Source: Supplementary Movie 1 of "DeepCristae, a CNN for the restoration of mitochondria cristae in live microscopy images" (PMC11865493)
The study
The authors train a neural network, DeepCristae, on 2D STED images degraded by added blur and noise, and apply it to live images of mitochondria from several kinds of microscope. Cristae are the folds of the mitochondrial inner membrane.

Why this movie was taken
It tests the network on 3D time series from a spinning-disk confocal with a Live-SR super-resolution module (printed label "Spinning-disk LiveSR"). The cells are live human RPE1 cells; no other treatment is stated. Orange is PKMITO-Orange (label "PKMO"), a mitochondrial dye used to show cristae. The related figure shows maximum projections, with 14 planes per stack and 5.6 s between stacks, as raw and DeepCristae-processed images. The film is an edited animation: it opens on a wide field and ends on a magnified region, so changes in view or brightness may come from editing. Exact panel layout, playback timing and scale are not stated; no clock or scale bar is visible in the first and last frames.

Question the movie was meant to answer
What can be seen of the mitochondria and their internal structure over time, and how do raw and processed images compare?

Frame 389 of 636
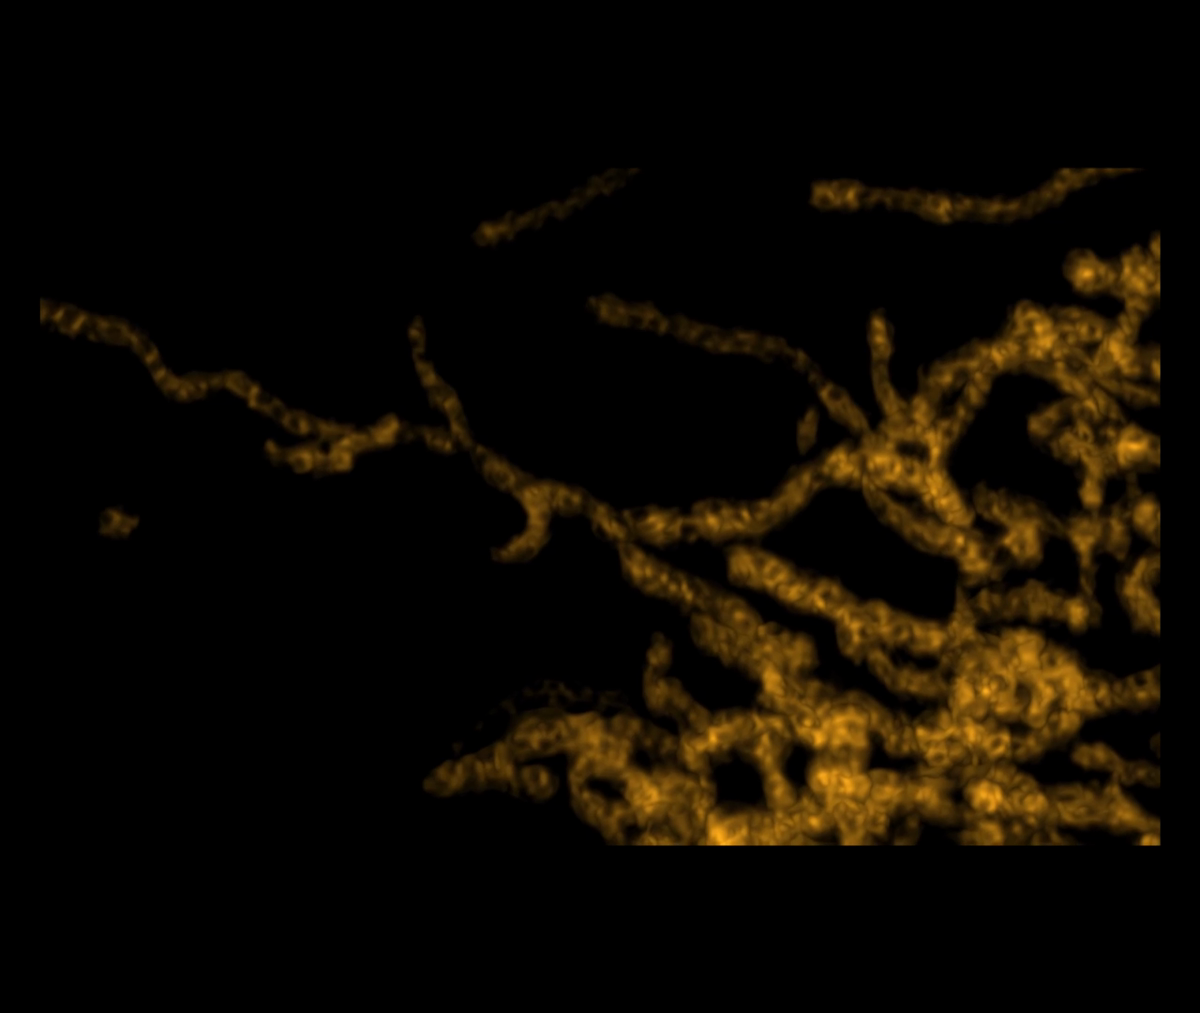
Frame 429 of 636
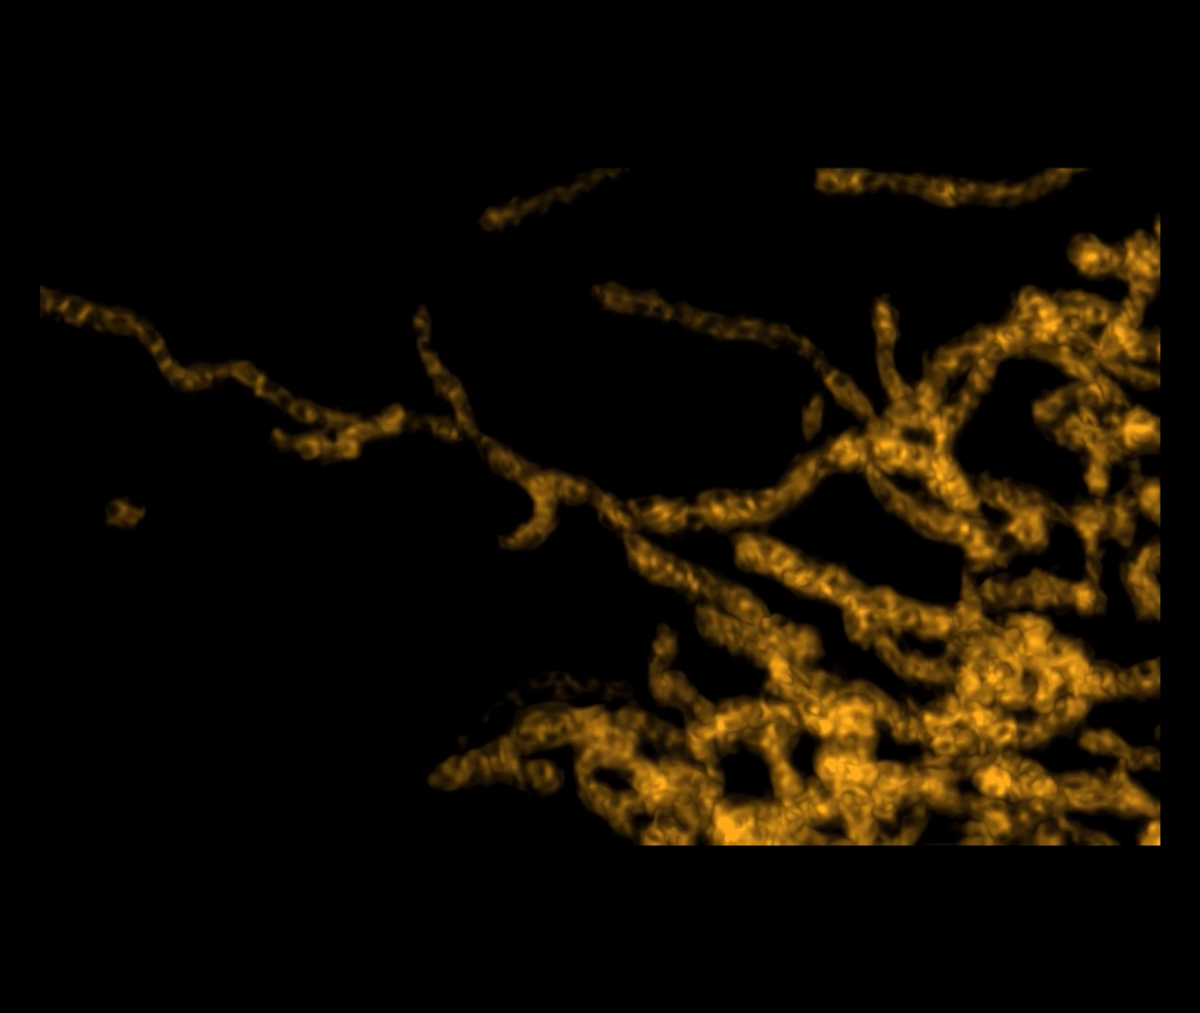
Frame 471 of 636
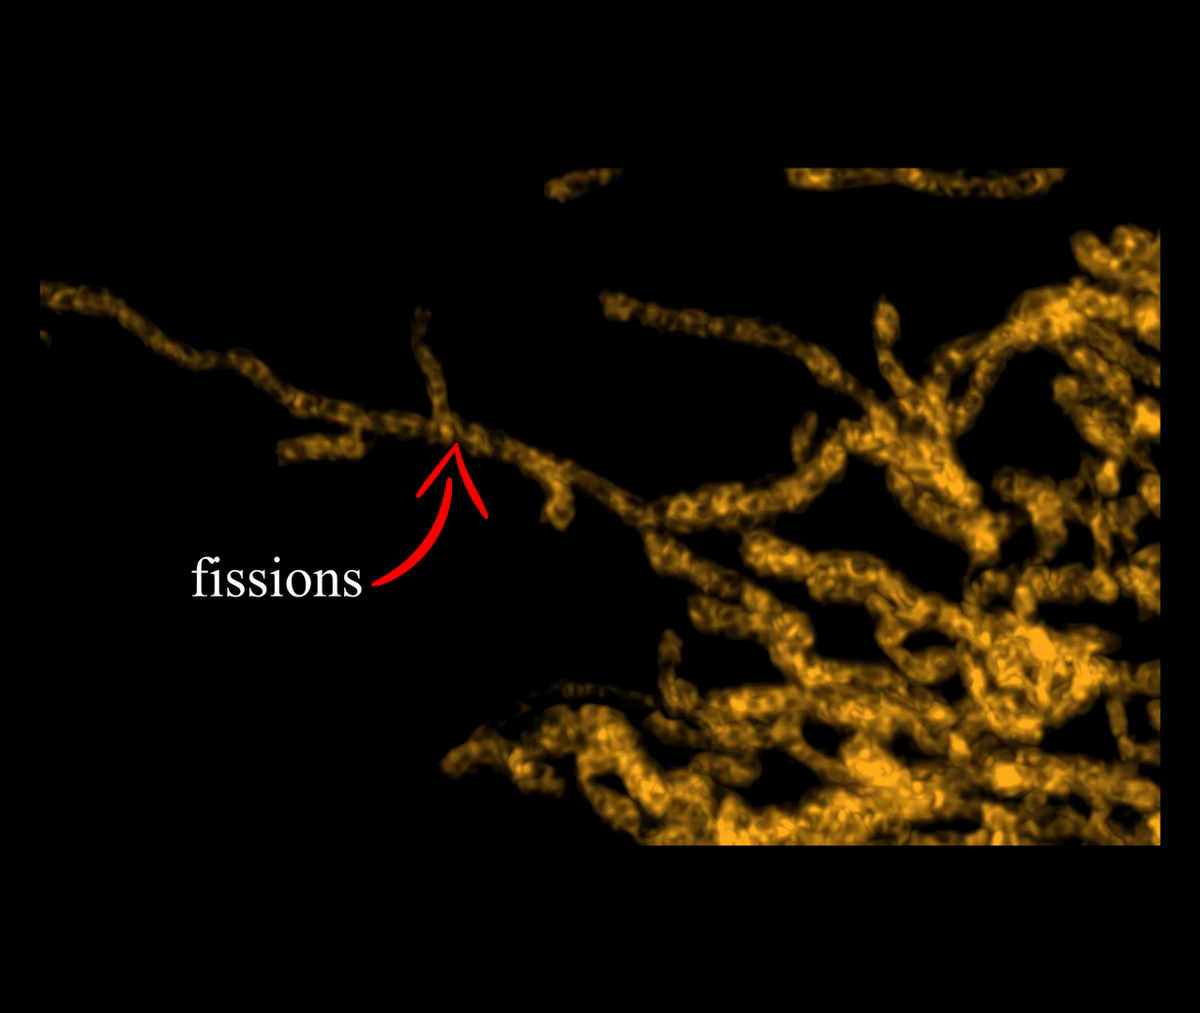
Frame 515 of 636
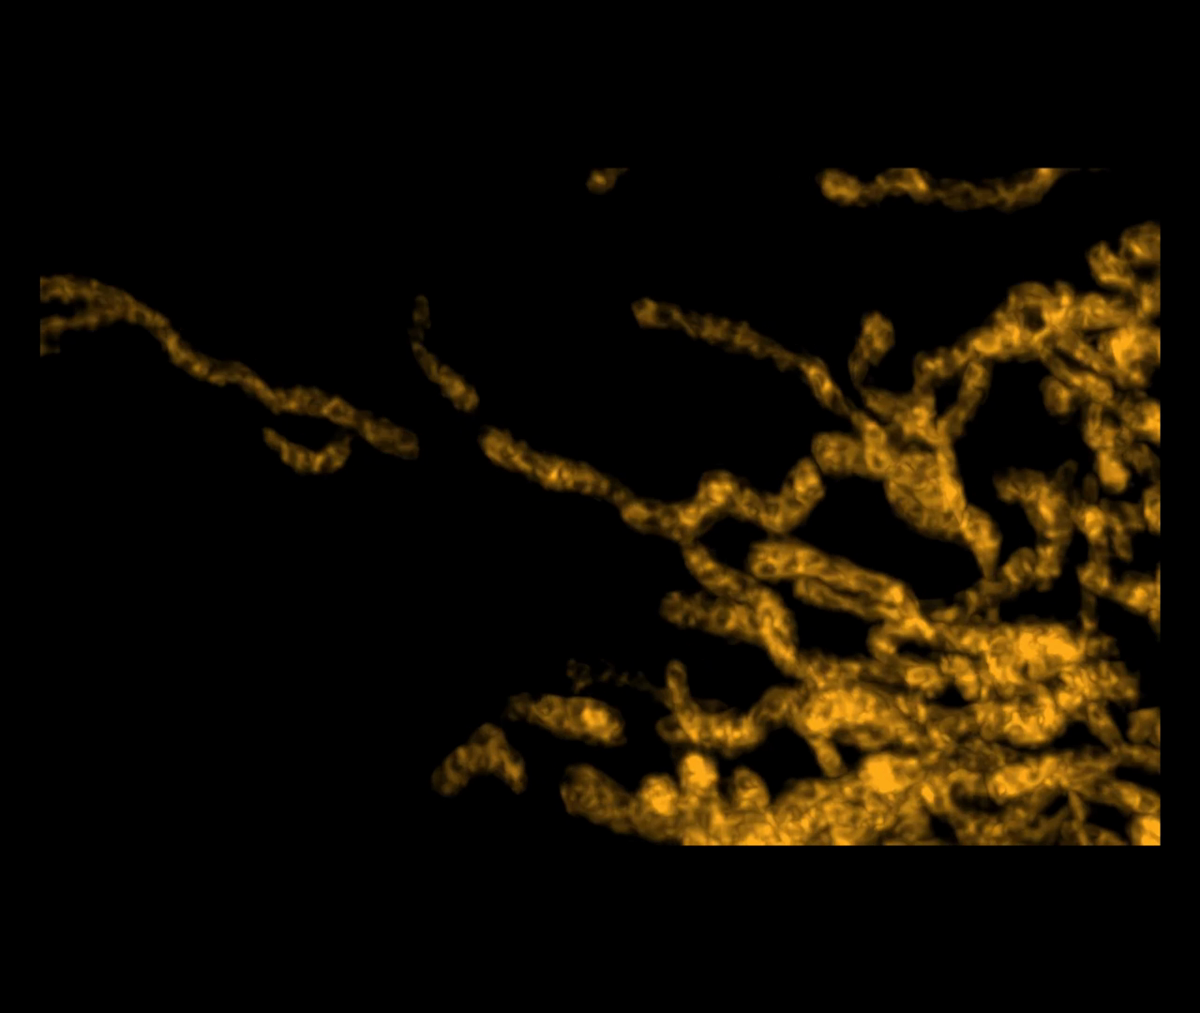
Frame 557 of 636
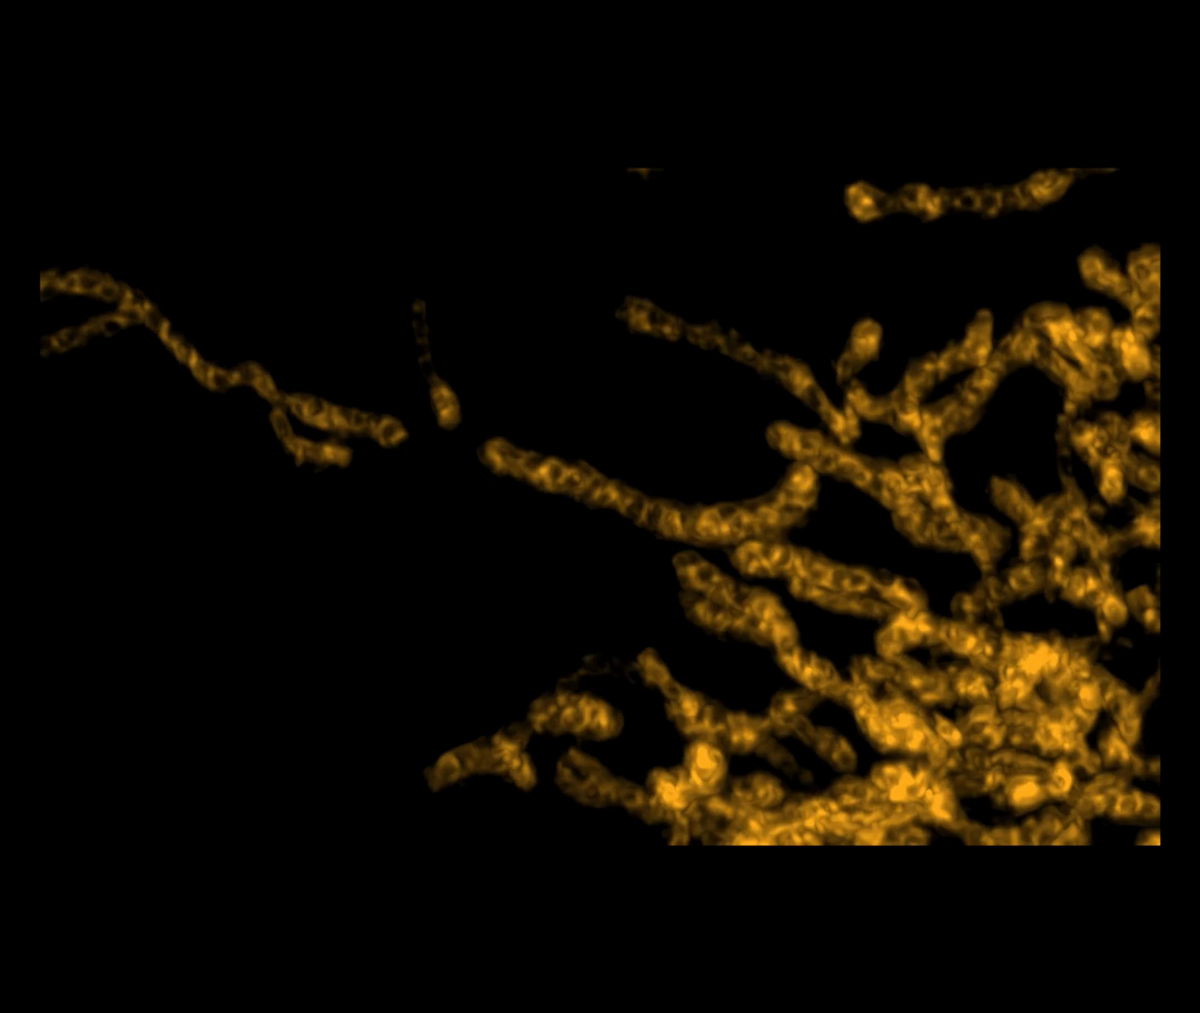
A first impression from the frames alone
Branch point parts, rejoins, then divides stepwise, and the upper branch changes partner. Seen: the outer arm is separated at frame 453 while the upper branch stays with the inner part. All three arms meet again at frame 471. By frame 490 the inner part has separated while the upper branch stays with the outer arm; the notes place the branch's own detachment near frame 495. The authors' single label, 'fissions', does not describe the rejoining or the change of partner. Established: fission and fusion can follow each other closely at one site. Inference: the junction may be a persistent hotspot, for example an ER contact that supports both processes. Ends that only touched loosely could also explain the first parting.

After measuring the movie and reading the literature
Mitochondrial junction parts, rejoins, then a branch switches
At one three-way mitochondrial junction in one live human cell, one arm parts and meets the others again within about half a minute, and the junction then splits at a different place, leaving a side branch briefly with the other arm; whether the membranes truly fused is not known.

What could not be tested comes first: without raw 3D stacks, a content-mixing probe or ER, Drp1 and mitofusin labels, contact cannot be told from fusion. What follows is one junction in one cell.

Mitochondria constantly join and divide, and a three-way junction offers three places to do either. The authors' arrow says 'fissions'. The pixels show more. Image jumps give the time points. At T1-T2 outer arm, upper branch and inner part meet. At T3-T5 the outer arm has no path to the others even at grey level 2, across 13-18 px, while the upper branch stays on the inner part by a thinning neck. It touches again at T6. At T7-T8 all three are joined at levels 32-56; at T9 the inner neck is a thread; at T10 it is gone, the branch remaining on the outer arm until it is free at T13. Moving the seed points changes nothing.

A control was needed. Three bright stretches of tube never break falsely (39 of 39 measurements), but the dim far part of the upper branch does, in 3 of 13 stacks, although raw T10 shows it continuous. Restored gaps alone are therefore not proof. The raw panels of Fig. 7e do show the T3 notch, T7 junction, T10 switch and T13 separation; T4-T5 rest on restored data.

Two measurements speak against reading the first parting as fission. The first outer link was already weak (22-24). Tips also touch without lasting union: the freed branch meets the inner tip for one stack at frame 521, and a nearby arm abuts its neighbour without clear merging. Lost docking is as likely as fission for that step. Real fusion at T7-T9 is likely (0.6), not shown. The persistent hotspot is untested.

The full sequence was found in 0 of 3 other movies, viewed on sampled frames, and not at the one other site examined here.

The authors show the sequence in Fig. 7e, but the passages I read do not describe the rejoining or the switch. In print, fission then fusion within 15-60 s is the commonest paired pattern in HeLa, including a branched mitochondrion that splits and re-fuses with another. Tip-to-side events make and unmake three-way nodes, and cycles at shared ER nodes are reported. What is left is a well-resolved single example of a known kind, already pictured by its authors.

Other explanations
1. The outer tip was only docked at T1-T2, so the first parting is lost contact, not fission. Probability 0.5 for that step (compatible with the best explanation for the rest). For: link only 22-24; touch-and-leave at frame 521; abutting second site. Against: raw T1 looks like a smooth Y.
2. No fusion at all; ends overlap or touch at T7-T9. Probability 0.3. For: projection only, resolution ~0.14 um. Against: raw T7 is a smooth junction without a seam; the outer-upper link is the strongest at T8-T9 (56).
3. Restoration drops a dim bridge in the first gap. Probability 0.12, higher than I first gave: 3 of 13 stacks show such a false break in the dim upper branch. Against: raw T3 shows the notch; 39 of 39 bright-tube measurements unbroken. T4-T5 have no raw panel.
4. A bridge or separation in depth. Probability 0.1; 14 planes are projected, no z data.
5. Splice or repeated frames. Below 0.02: ordered stacks match the figure's T numbers.

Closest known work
Nearest: PMC3359327 (opened), HeLa and MEF: paired events within 15-60 s; fission then fusion is the commonest pattern (0.41 in HeLa), including a branched mitochondrion that splits and re-fuses with another. Left as new: only one junction followed arm by arm at 5.6 s with a cristae dye, with the branch leaving with the other arm. 
PMC9725753 (opened): states that fission-fusion cycles occur at the same ER-set nodes, citing Abrisch et al. 2020 (not found in my search). Has ER and machinery labels, which are absent here. 
PMC3486901 (opened): tip-to-side fusion and fission make and unmake three-way nodes, the elementary steps of a partner change. 
PMC10052876 (opened): SLC25A46 foci at most tips and branch points and at virtually all fusion and fission sites. 
PMC10184899 (opened): nodes near fission and fusion sites move nearly twice as fast; branch switching not singled out in the passages read. 
Liu et al. kiss-and-run paper not available, known to me only from memory and from PMC3359327's discussion.

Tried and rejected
Restoration artefact as the whole explanation: rejected on raw T3, T7, T10, T13, but kept as a risk for T4-T5 because the restored film does produce false gaps. Seed choice: no effect. Splice or repeats: rejected. Arrow hiding a bridge: green channel used. Depth from Fig. 7a: not usable. Rejoining of the freed branch at frame 521: a one-stack touch. Second site as a true repeat: not accepted.

